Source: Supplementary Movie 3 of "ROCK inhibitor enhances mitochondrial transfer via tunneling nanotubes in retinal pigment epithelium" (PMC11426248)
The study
The authors co-culture differently labelled ARPE19 cells, a human retinal pigment epithelial line, treat them with the ROCK inhibitor Y-27632, and examine cell shape, the cytoskeleton, connections between cells and the mitochondria.

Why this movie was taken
It is the live-imaging record of mitochondria in Y-27632-treated cells; a separate movie shows untreated cells. Donor ARPE19 cells carry GFP targeted to mitochondria (green). Recipient ARPE19 cells, mixed in at 1:1 in direct contact, are stained with Cell Trace Violet, which the paper calls CM (blue, marks the cell body). The outlines of the green cells are not labelled. Single merged panel, confocal time-lapse, 40x objective, 37 °C and 5% CO2. The related figure gives 40 µM Y-27632; when the drug was added relative to the first frame is not stated. 220 frames; frame interval and total duration are not stated and no clock is printed. Scale bar 100 µm.

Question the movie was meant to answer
How are mitochondria distributed over time in cells treated with Y-27632, and do they stay within their cell of origin or not?

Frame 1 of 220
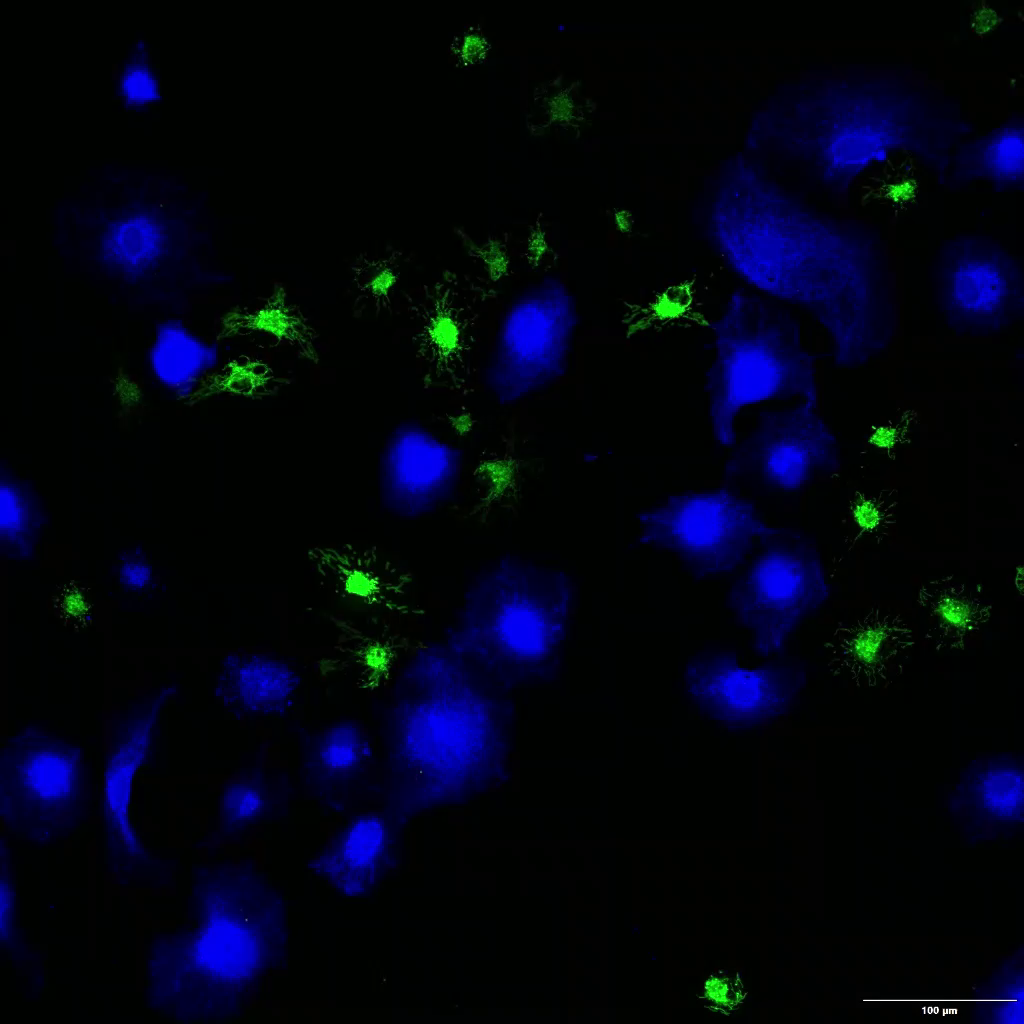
Two populations of ARPE19 cells share this dish: donors whose mitochondria carry GFP, and recipients whose cell bodies are filled with CM. In animal cells generally, kinesin and dynein carry mitochondria along microtubules, while ROCK drives myosin II contraction and stabilises actin stress fibres. Y-27632 should relax that contractility, which in many cell types lets thin, long processes extend and persist. The experiment asks whether such remodelling also changes where mitochondria go, including into neighbouring cells.

At this point the donors hold most of their mitochondria in a dense mass beside or around the nucleus, with filaments and short rods radiating outward, as expected for a network organised on microtubules from a perinuclear centre. Dark nuclear spaces show in several donors. One donor, midway down the right side of the culture, has a sparse string of mitochondria leading toward the donor below, probably inside a thin process, though its membrane is unlabelled.

The culture is sparse, and many recipients are spread with broad thin margins; some are crescent-shaped or tapered, so ROCK inhibition may already be acting, but drug timing is unknown. I see no clear GFP network inside a CM-labelled body. Tiny specks over a few recipients are too small to identify, and later overlap alone won't prove transfer.

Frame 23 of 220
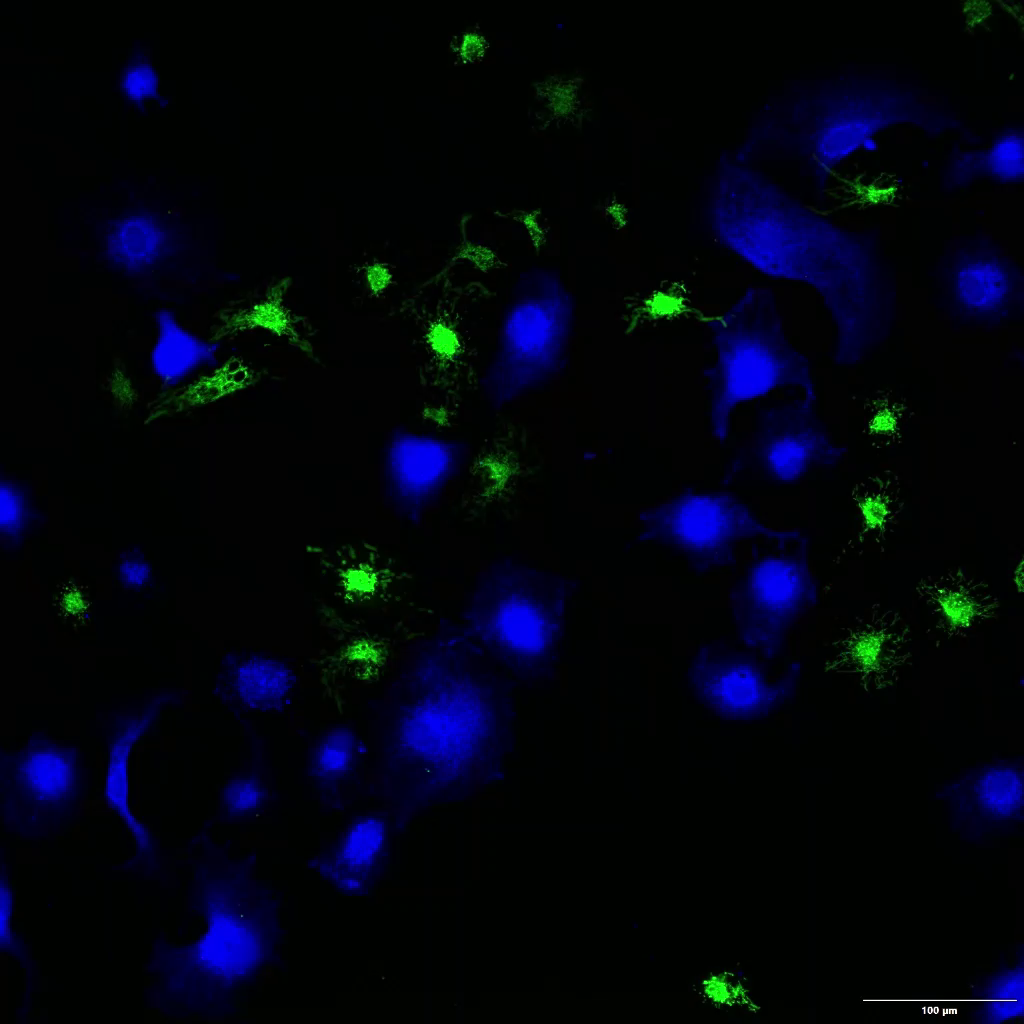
Several donors are sending mitochondria outward in narrow files while most of their network stays around the nucleus. The donor left of the column of recipients advances a thin mitochondrial strand step by step to the margin of the nearest recipient, while its main mass closes over the nuclear space. The donor beside the two giant recipients extends longer filaments toward them, and one of the paired donors at left stretches its network into a wedge. Most cell bodies move little, so the mitochondria are probably riding microtubules into growing processes, though those membranes are unlabelled.

Recipients meanwhile draw their margins in. The lower giant thins from about 69 to 58 µm across as a cell-free gap opens between it and the recipient below, and the crescent-shaped cell narrows while keeping thin, curved tails. Weakened myosin II contractility could leave such tails behind, but the giant's edge clearly still retracts, and without untreated cells here I can't assign either to Y-27632.

The strand touching the recipient is still continuous with its donor. That shows contact or overlap, not entry, and I see no transfer.

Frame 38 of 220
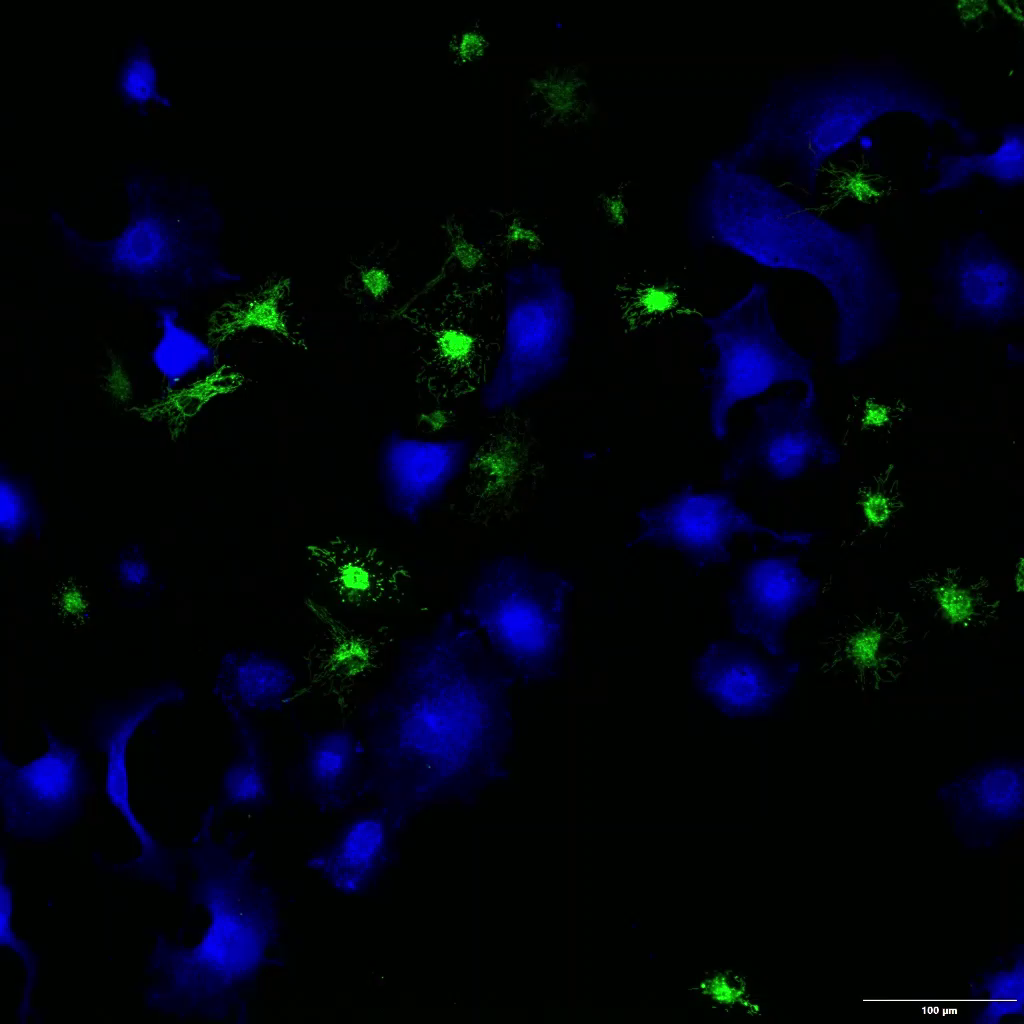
The donor left of the column of recipients pulls its mitochondrial strand back. The strand shortens from the recipient's margin and ends as broken pieces just short of it, leaving no visible GFP in the CM-labelled body. That contact was therefore transient, with no detectable delivery; either the process retracted or its mitochondria travelled back toward the donor's centre.

Elsewhere donors keep reorganising their networks. The lower of the paired donors at left turns a mesh with open gaps into long, branching filaments. The donor beside the giant recipients shifts toward them, and its fine filaments now overlie the edge of the lower one. These still trace back to the donor, so overlap is the safer reading.

The recipient above the pair spreads a broad, pointed margin, and one near the upper right edge extends a tapered process. Such protrusion fits reduced ROCK activity, but ordinary spreading could also explain it.

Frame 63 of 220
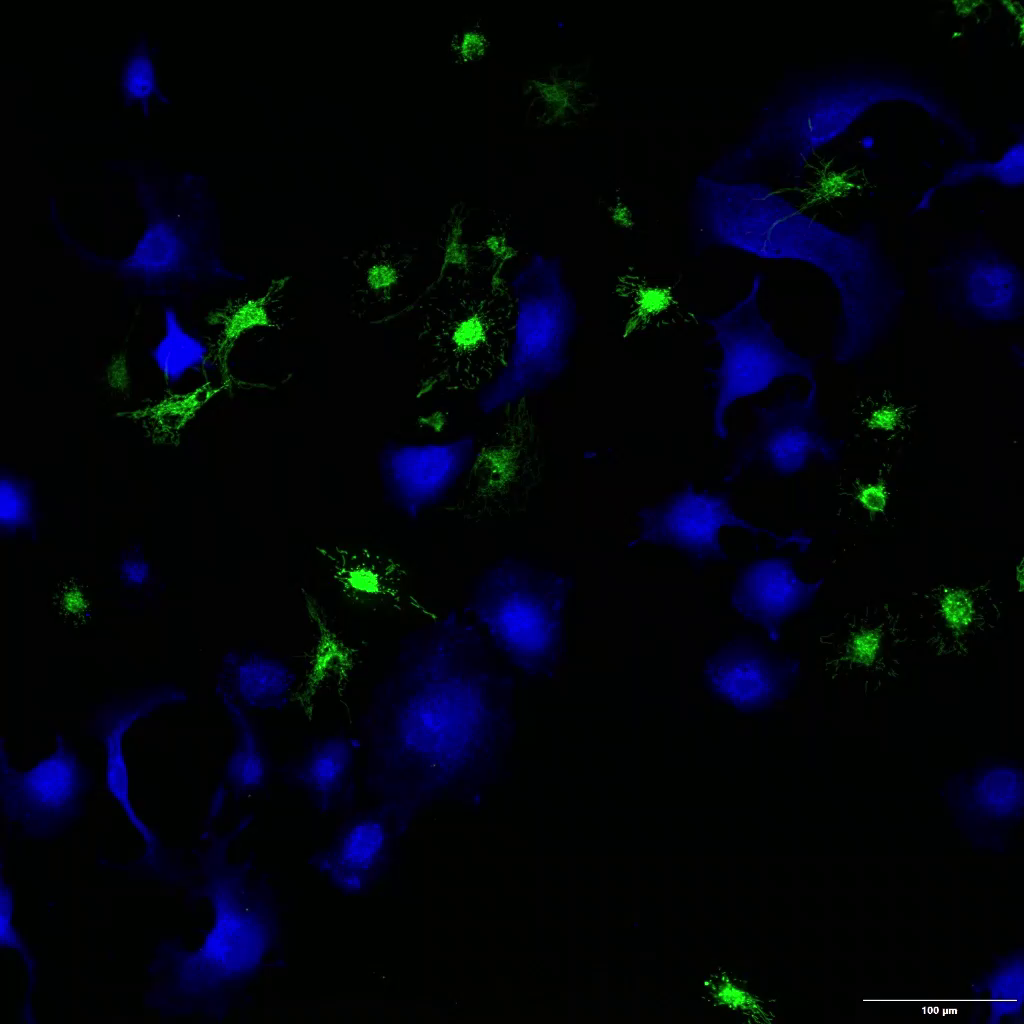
Donors are drawing their mitochondrial networks out into polarised arms, and the paired donors at left now meet. The upper one gradually sends a branch down beside the diamond-shaped recipient while the lower one stretches a thin arm away from it, until their networks touch or overlap. Both carry the same GFP, so exchange between them would be invisible.

The lower giant keeps retracting, from about 55 to 44 µm across, and the recipient below it is drawn into a thin spike pointing across the widening gap. The donor between the giants now lays longer filaments over the lower one and a few toward the upper, and the lower paired donor has fine filaments crossing the edge of the diamond-shaped recipient. These filaments lead back to donors, so they look like processes passing over or under recipients; I see no separate network inside a CM-labelled body.

The bright donor at lower centre changes from a rounded spread to an elongated one, with a file of mitochondria pointing toward the large recipients. The donor left of the recipient column instead builds an arm on its far side, so its earlier contact isn't renewed. Microtubule transport into growing processes probably explains these changes, but ROCK dependence remains untested here.

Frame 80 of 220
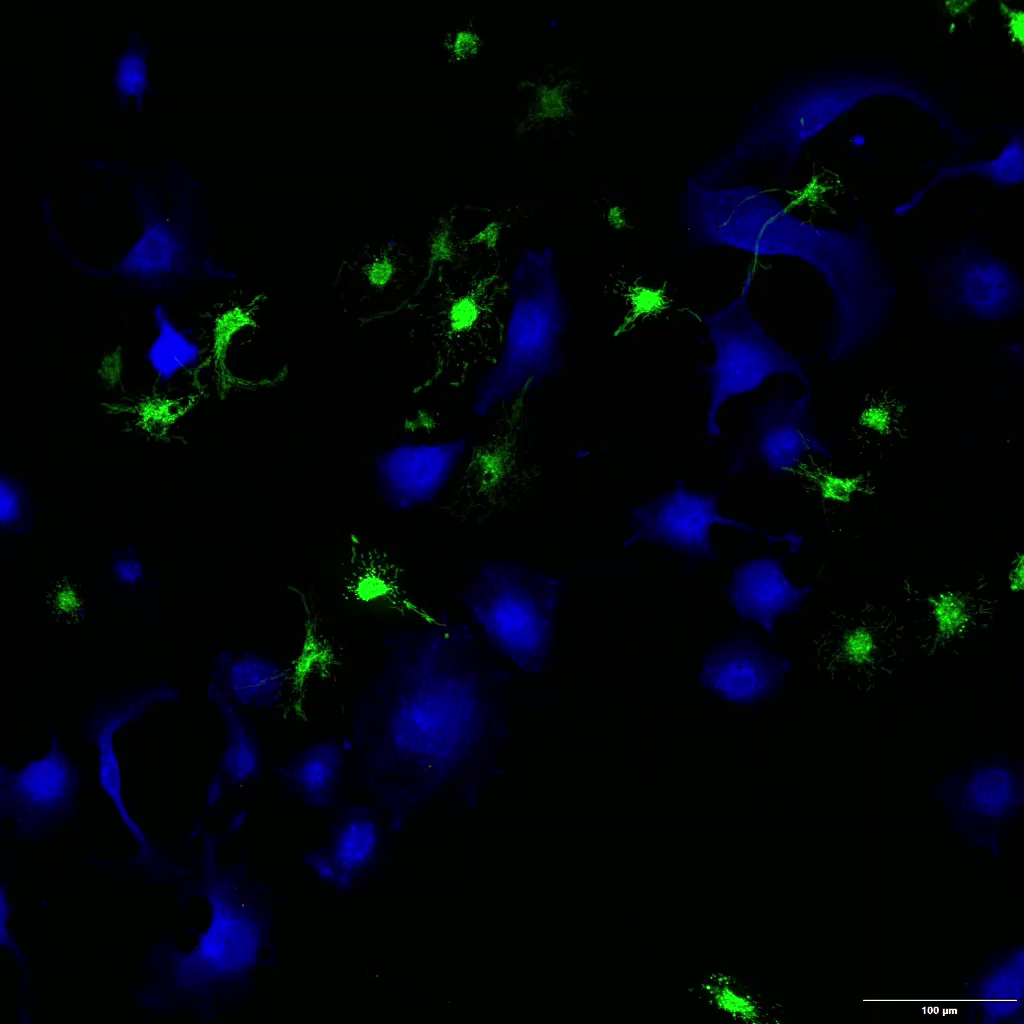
A donor and a recipient now bridge the gap between them. The donor between the giant recipients sends a long file of mitochondria across the lower giant, out over its far edge, until it meets the thin process of the recipient below. The mitochondria then advance along that process toward the cell body as the donor's remaining network narrows. Passing over the lower giant without stopping supports the earlier reading of overlap there. At the new junction, the mitochondria could lie in a donor process beside the recipient's or in a continuous bridge; the unlabelled donor membrane leaves this open. I see none inside the recipient's main body.

The upper of the two right-side donors polarises quickly: its rounded network, wrapped around the nucleus, shifts and stretches toward a small recipient, and its filaments overlie that cell's edge. Motors probably carry mitochondria into newly formed protrusions. Weakened ROCK-driven retraction would favour such protrusions, though ordinary migration could also produce them. The left-hand pair, meanwhile, keeps only a thinner link.

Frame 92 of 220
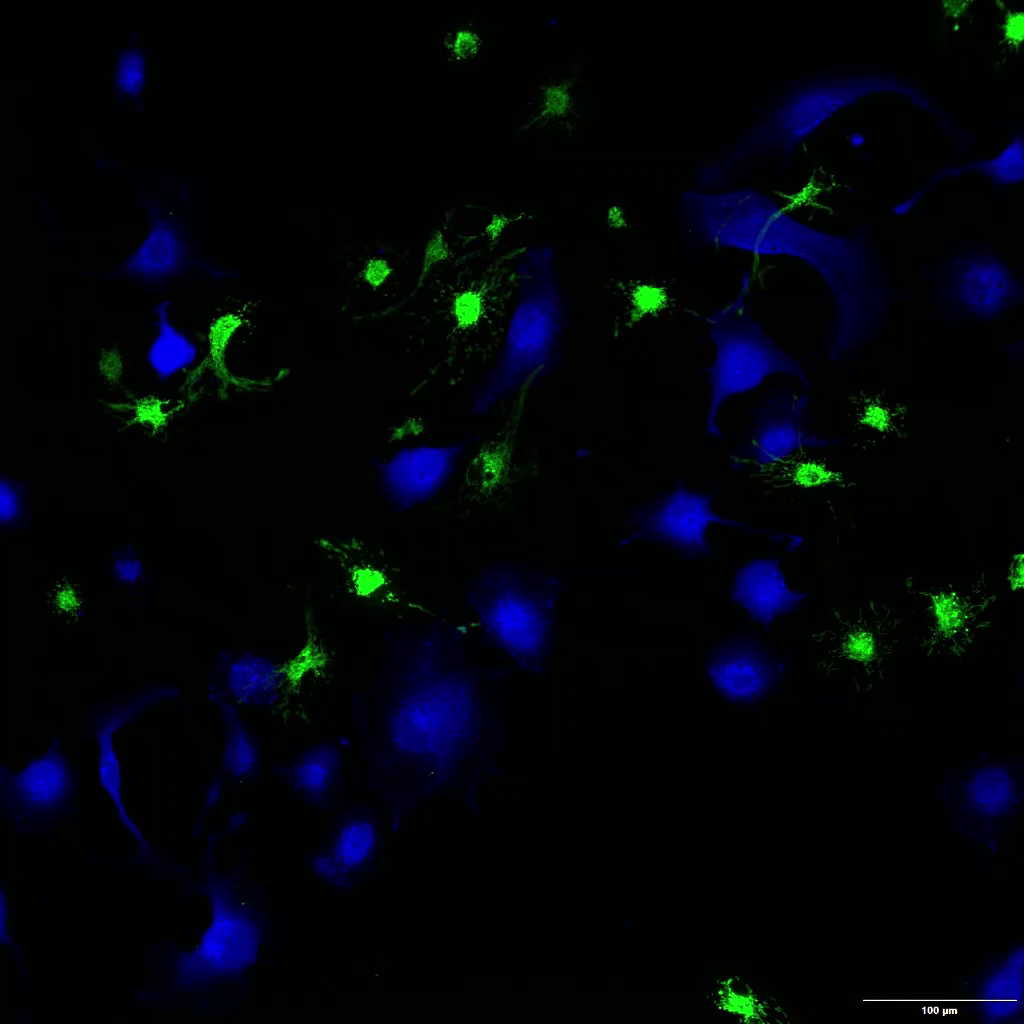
The bright lower-centre donor delivers mitochondria to the edge of the recipient beside it, the closest this movie has come to transfer. Its file first lengthens as a nearly continuous strand, then breaks up, leaving a small cluster at the recipient's margin where GFP and CM signals coincide, with a gap back to the donor. The cluster may have entered a recipient protrusion, or may still sit in an unlabelled donor process whose intervening stretch holds no mitochondria. I see none in the recipient's main body.

At the bridge from the lower giant, mitochondria reach the base of the recipient's process, then the file thins and fragments, leaving a few pieces near that base. On the opposite side of the same recipient, the donor left of the column sends a sparse strand back to the corner it had touched near the start, so donor processes can revisit a contact. Entry remains unproven at both places.

The polarised right-side donor advances its nuclear region about 18 µm toward the small recipient and fans filaments along that cell's lower edge, so part of this shift is cell migration. The donor below the recipient column gathers its mitochondria into a tighter arm along the neighbouring recipient, probably along bundled microtubules.

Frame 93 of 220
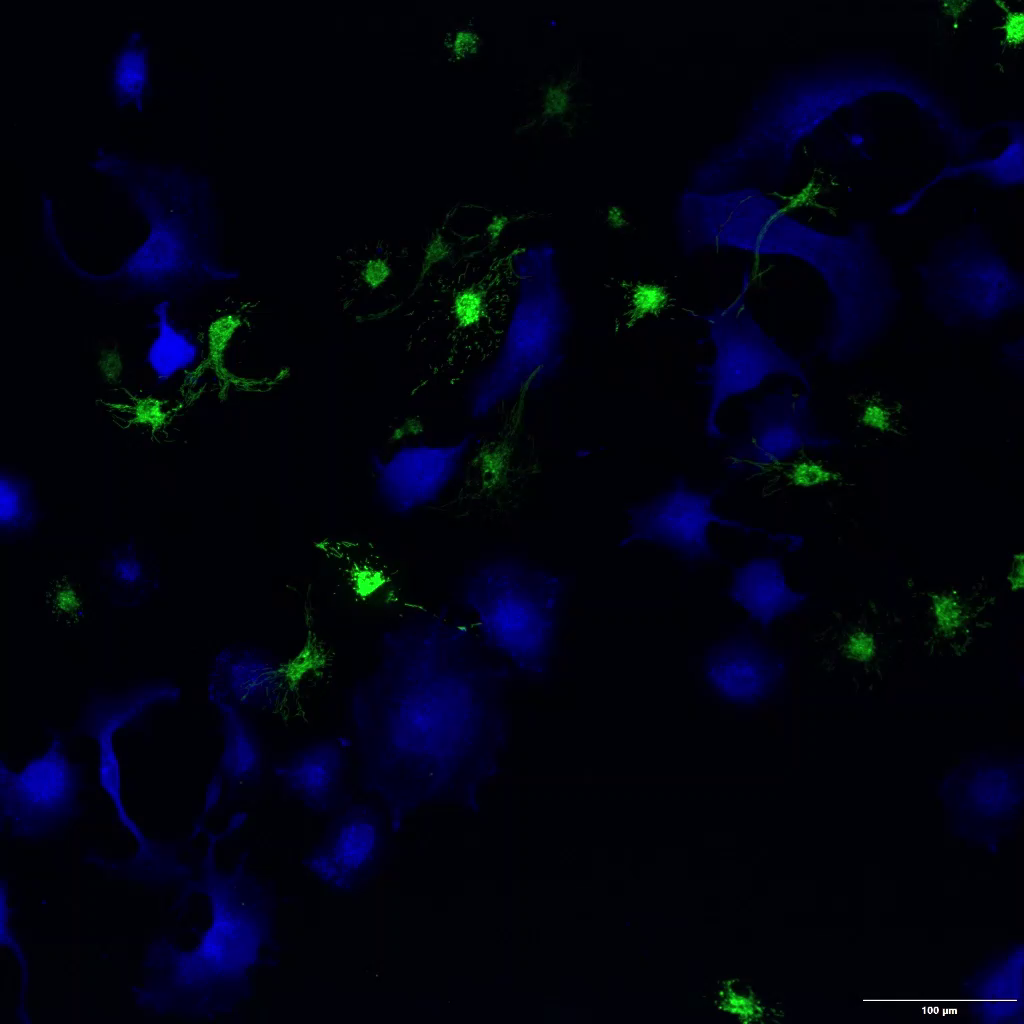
The cells probably did not rearrange in this single step. Recipients across the whole dish reveal broad, thin margins and tails at the same moment as their thick bodies dim, which points to a focus shift toward the substrate, not to synchronous spreading. The recipient above the left-hand pair, for example, now shows a wide sheet and a long curved tail that probably already existed. These cells are therefore flatter and farther-reaching than they looked, consistent with low contractility but not proof of a Y-27632 effect.

Donor filaments are also better resolved near the substrate. At the bridge below the lower giant, mitochondria form a longer strand along the recipient's process to its base, so the thinning and fragmentation I described at frame 92 may have been partly a focus effect. The small cluster beside the lower-centre recipient persists, still separated from its donor by a gap. I still see no GFP network clearly inside a recipient's main body.

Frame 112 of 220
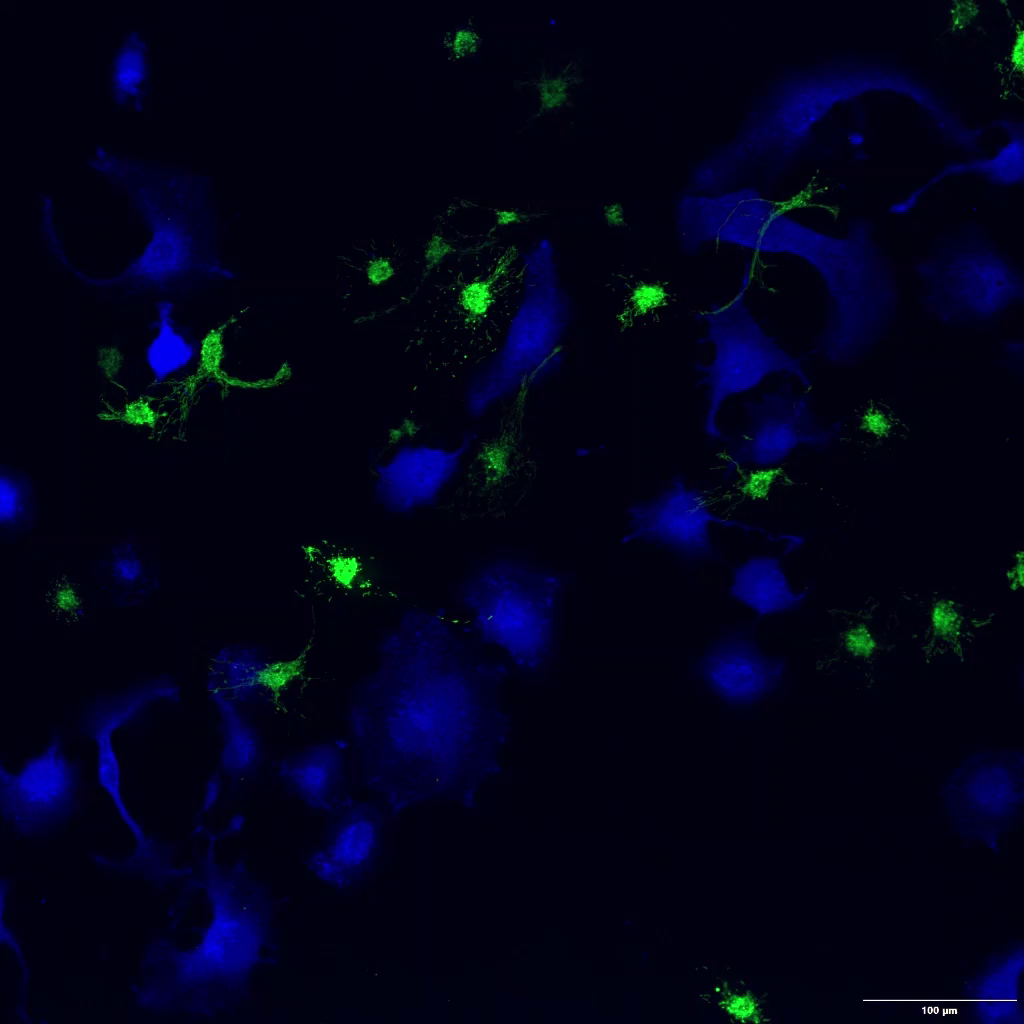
The bright lower-centre donor draws back while part of its mitochondrial file stays with the recipient beside it, making this the strongest transfer candidate so far. The file first lengthens toward that cell, then breaks up again; a short rod moves from the recipient's edge to just inside its CM-labelled margin as the donor's dense centre shifts away by about 17 µm. The rod may now be in the recipient, or in a thin donor process lying over it; it has not reached the main body.

Other donors show how easily overlap arises. The right-side donor migrates past the small recipient, about 32 µm in all, and its leading filaments cover the edge of the next one. The lower-left donor likewise moves onto a recipient, trailing a thinning strand. At the giant-cell bridge, the file becomes continuous and no longer ends at the recipient's process: it follows that cell's upper margin to its far corner and slightly beyond, while a second, short branch grows into the gap beneath the giant. Skirting the margin favours a donor process passing alongside over delivery into the cell. The left-hand pair's networks are linked more densely again, probably through renewed process growth.

